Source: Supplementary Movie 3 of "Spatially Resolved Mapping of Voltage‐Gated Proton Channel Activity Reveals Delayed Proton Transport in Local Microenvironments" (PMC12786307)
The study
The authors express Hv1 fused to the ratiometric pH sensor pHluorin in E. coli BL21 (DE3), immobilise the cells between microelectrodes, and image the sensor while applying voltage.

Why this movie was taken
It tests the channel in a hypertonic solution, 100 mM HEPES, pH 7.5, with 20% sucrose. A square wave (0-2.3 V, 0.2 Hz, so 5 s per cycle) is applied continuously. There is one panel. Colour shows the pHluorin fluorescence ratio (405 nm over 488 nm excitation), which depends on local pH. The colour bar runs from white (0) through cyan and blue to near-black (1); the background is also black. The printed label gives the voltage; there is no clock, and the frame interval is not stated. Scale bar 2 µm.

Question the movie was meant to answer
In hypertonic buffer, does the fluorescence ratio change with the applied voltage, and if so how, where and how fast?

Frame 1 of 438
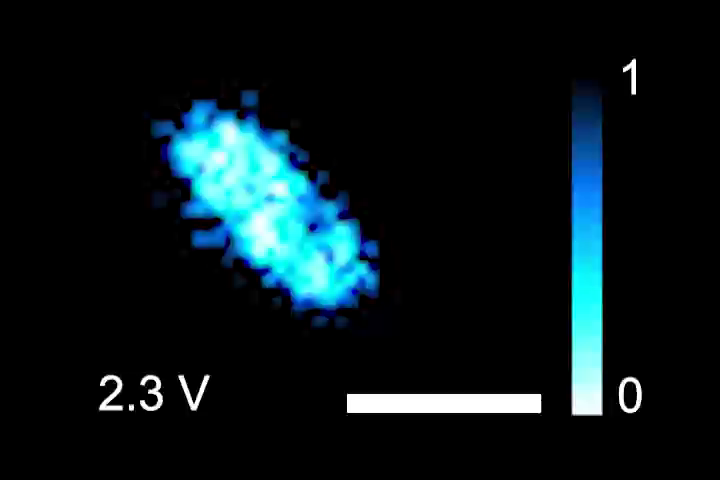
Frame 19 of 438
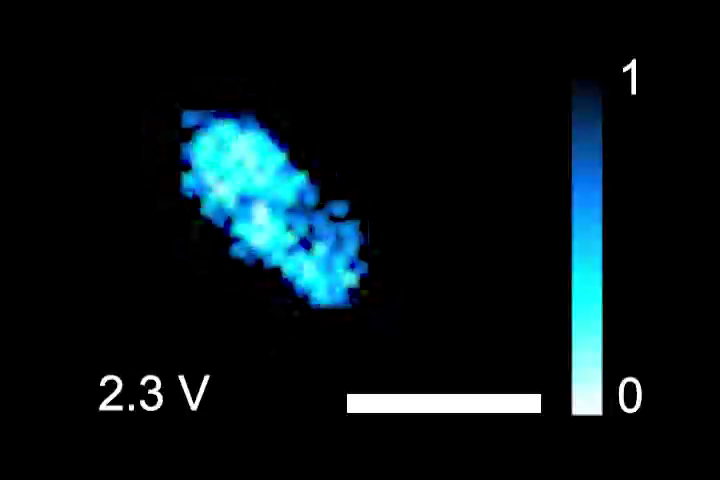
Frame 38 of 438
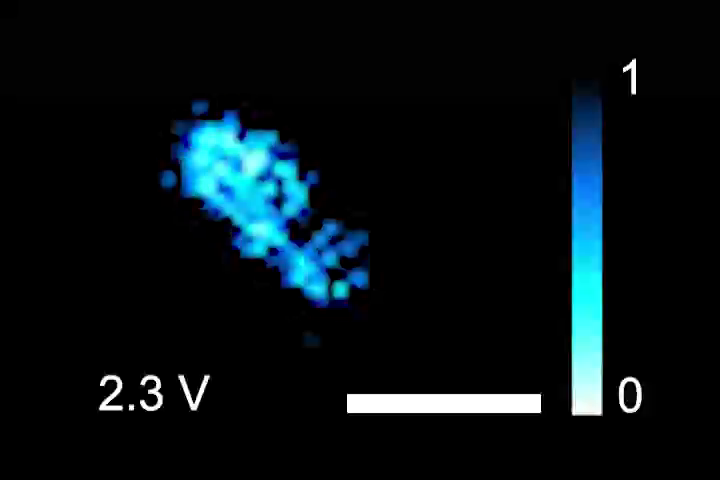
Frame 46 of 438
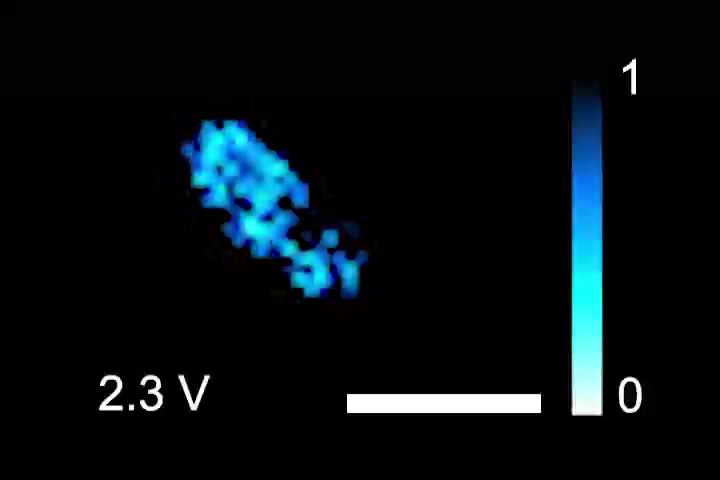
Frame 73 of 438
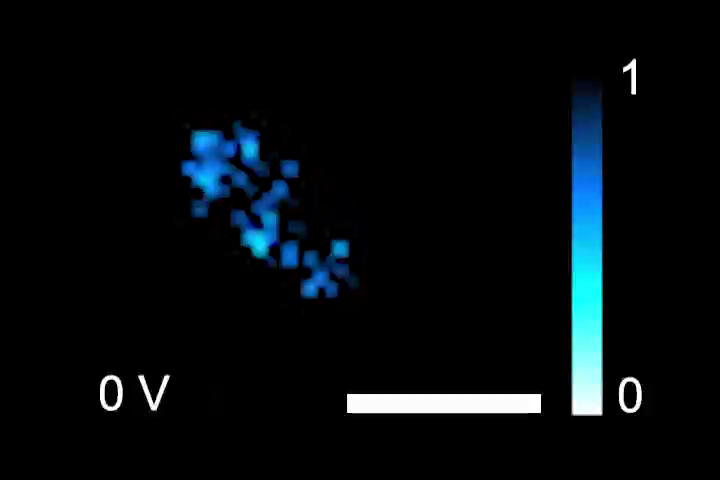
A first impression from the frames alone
The cell does not return to its starting state: each pulse begins and ends less acidic than the one before. Seen: the wider half starts at about 0.2, is mostly 0.3-0.6 before pulse 2 (frames 139-148) and about 0.5-0.7 before pulse 3 (frames 286-296). Pulse 1 leaves about half of the cell readable (frames 70-73), pulse 2 a few spots (frames 214-217), and pulse 3 reaches that state earlier (frame 346). By my notes, readable area at the end of the three rests falls from about 97% to 85% to 60-65%. Within pulses 2 and 3 the rate of loss is similar, so a roughly constant response seems to ride on a drifting baseline. Inference: the cell may gain a net alkaline load per cycle because acid return is slower than the 2.5 s rest. Residual electrode alkali, unequal bleaching of the two excitation forms, focus drift or progressive membrane damage would look alike.

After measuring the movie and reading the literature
Bacterium's pH-sensor signal ratchets upward pulse by pulse
In one bacterium in sucrose the pH-sensor ratio rises with each voltage pulse, only partly falls back in each rest, and so climbs step by step; three cells without sucrose and the paper's own plots show similar climbs, and the movie cannot tell alkali build-up from loss of usable fluorescence.

First, what is missing: the movie gives only a ratio, and no unpulsed, inhibited or raw-channel recording exists for sucrose. The cause therefore cannot be tested here.

What is seen is clear. In the one hypertonic cell, the mean ratio was 0.40 at the start and 0.59, 0.74 and 0.86 at the ends of the three rests (3 of 3 higher than before); pulse ends were 0.83, 0.99 and 1.00, the last two at the display ceiling. Readable area after rests was 91%, 74% and 50%. Pulse 3 emptied the display sooner than pulse 2. The first two upstrokes were equally steep, 0.265 and 0.269 per second; the third, clipped, was 0.210, and the last fall was half as fast as the first.

Sucrose is not required. In isotonic Movie 1, 3 of 3 cells climb over the later rests, the largest ending rests near 0.45, 0.55, 0.60 and 0.67, though all three first fell below their starting values.

Why? The background ratio is near 1, so a cell losing fluorescence fades to the same black as a cell turning alkaline. Start values lie below the paper's calibration, so 'less acidic' is not shown. Bleaching is real in Movie 2 (28% left after 300 frames). As sole cause in Movie 3 it would need about a thirteen-fold loss and a second upstroke 0.7 times the first, against 1.0 measured (inference; laser power unknown). The slower last fall, the pixelwise scaling and some of the noise do fit fading signal.

The paper's isotonic plots favour a pulse-driven cause: in Figs 2E and 3H the ratio is roughly level for 5 s, then the troughs step up after pulses, while one inhibitor trace and one free-pHluorin trace do not climb. Against a general ratchet, Fig 2B peaks stay put, Fig 4A shows little climb and the hypertonic cell of Fig 6C recovers nearly fully. TMRM also steps down, so lasting depolarisation competes with a proton deficit.

I put 60% on pulse-driven incomplete recovery, of which a proton deficit is 30%; bleaching as main cause 30% in its two forms; electrode alkali 7%; focus 3%.

The authors discuss slow closing and slow proton supply but, in the passages read, not a rising baseline. They nevertheless plot it in isotonic cells. What remains is a modest caution: time constants pooled across cycles may mix states, and the display ceiling hides later peaks.

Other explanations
1. Bleaching towards a background ratio of 1: about 22% as main cause, likely a contributor. For: background near 1; Movie 2 (one cell) is at half by frame 151 and 28% by frame 301, i.e. about 7.5 and 15 s if every 50-ms exposure is kept; shrinking 1-R and slower falls in rest 3. Against: core ratio 0.27 at start and 0.83 at end of rest 3; under R=(F405+B)/(F488+B) with equal, constant backgrounds this needs at least about a 13-fold loss of F488 in 15 s (my arithmetic), against 3.6-fold under continuous 1.7-mW light in Movie 2; and a second upstroke about 0.7 times the first, where 1.0 was measured. Laser power in Movie 3 is unknown, so it is not excluded.
2. Unequal bleaching of the two excitation forms: about 8%. Would drift the ratio; but simple multiplicative scaling predicts a nearly doubled second upstroke, not seen, and the isotonic 2GBI and pre-pulse traces stay roughly level.
3. Residual electrode alkali: about 7%. For: 2.3 V on Pt may electrolyse water; NaOH raises the ratio (Fig 4G-H). Against: 100 mM HEPES; free-pHluorin and 2GBI traces do not climb, but these are isotonic and other cells.
4. Focus drift: about 3%. Three of three Movie 1 cells drift alike, which a common focus drift could also give; the paper's traces step with the pulses, which focus would not.
5. Membrane damage or lasting depolarisation: about 20%, counted inside the pulse-driven 60%. For: TMRM steps down in Fig 2B. Against: most recovery persists in cycles 1-2 and the 2GBI trace does not climb.
6. Display scaling cannot create the drift but clips its top.

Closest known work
Nearest opened paper: PMC12786307 (the source). Same: step-up of the rest level after pulses in isotonic Figs 2E, 3H and in Movie 1. What is left: only that it is also visible in the one hypertonic cell of Movie 3, and that the text does not comment on it. PMC6511025 (passages opened): bacteria stimulated electrically and imaged with a membrane-potential dye, with buffer reduced to suppress electrolysis; no Hv1 or pH. De-la-Rosa et al. 2016, doi 10.1085/jgp.201511496 (not opened; abstract quoted in the source supplement): Hv1 outward current depletes local protons, seen with attached Venus; same depletion idea, no repeated-pulse ratchet in the abstract. PMC7718894, PMC9606259, PMC4694651 (openings only): Hv1 fluorometry or pHluorin in E. coli; no cumulative pulse drift in the openings.

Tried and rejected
First colour decode mis-aligned; discarded. Frame-to-frame pixel noise at matched ratio as a proxy for photon loss: mixed, e.g. ratio bin 0.3-0.4 rises 0.165, 0.166, 0.186, 0.206 from early through the rests (few pixels late), as bleaching would give, while bin 0.7-0.8 goes 0.132, 0.141, 0.124, 0.119; no positive control, so not decisive. Pixelwise additive/multiplicative test: slopes 0.99, 0.80, 0.62 with intercepts -0.19 to -0.25; biased by clipping at 1. Possible re-use of Movie 1's left cell in Movie 3: shape correlation 0.91 at scale 1.75, but the highest noise correlations fall in nearly empty frames, so no evidence of re-use and no proof against. Movie 1's upper colour limit (0.69) clips its cells 2 and 3 from the second full rest on.

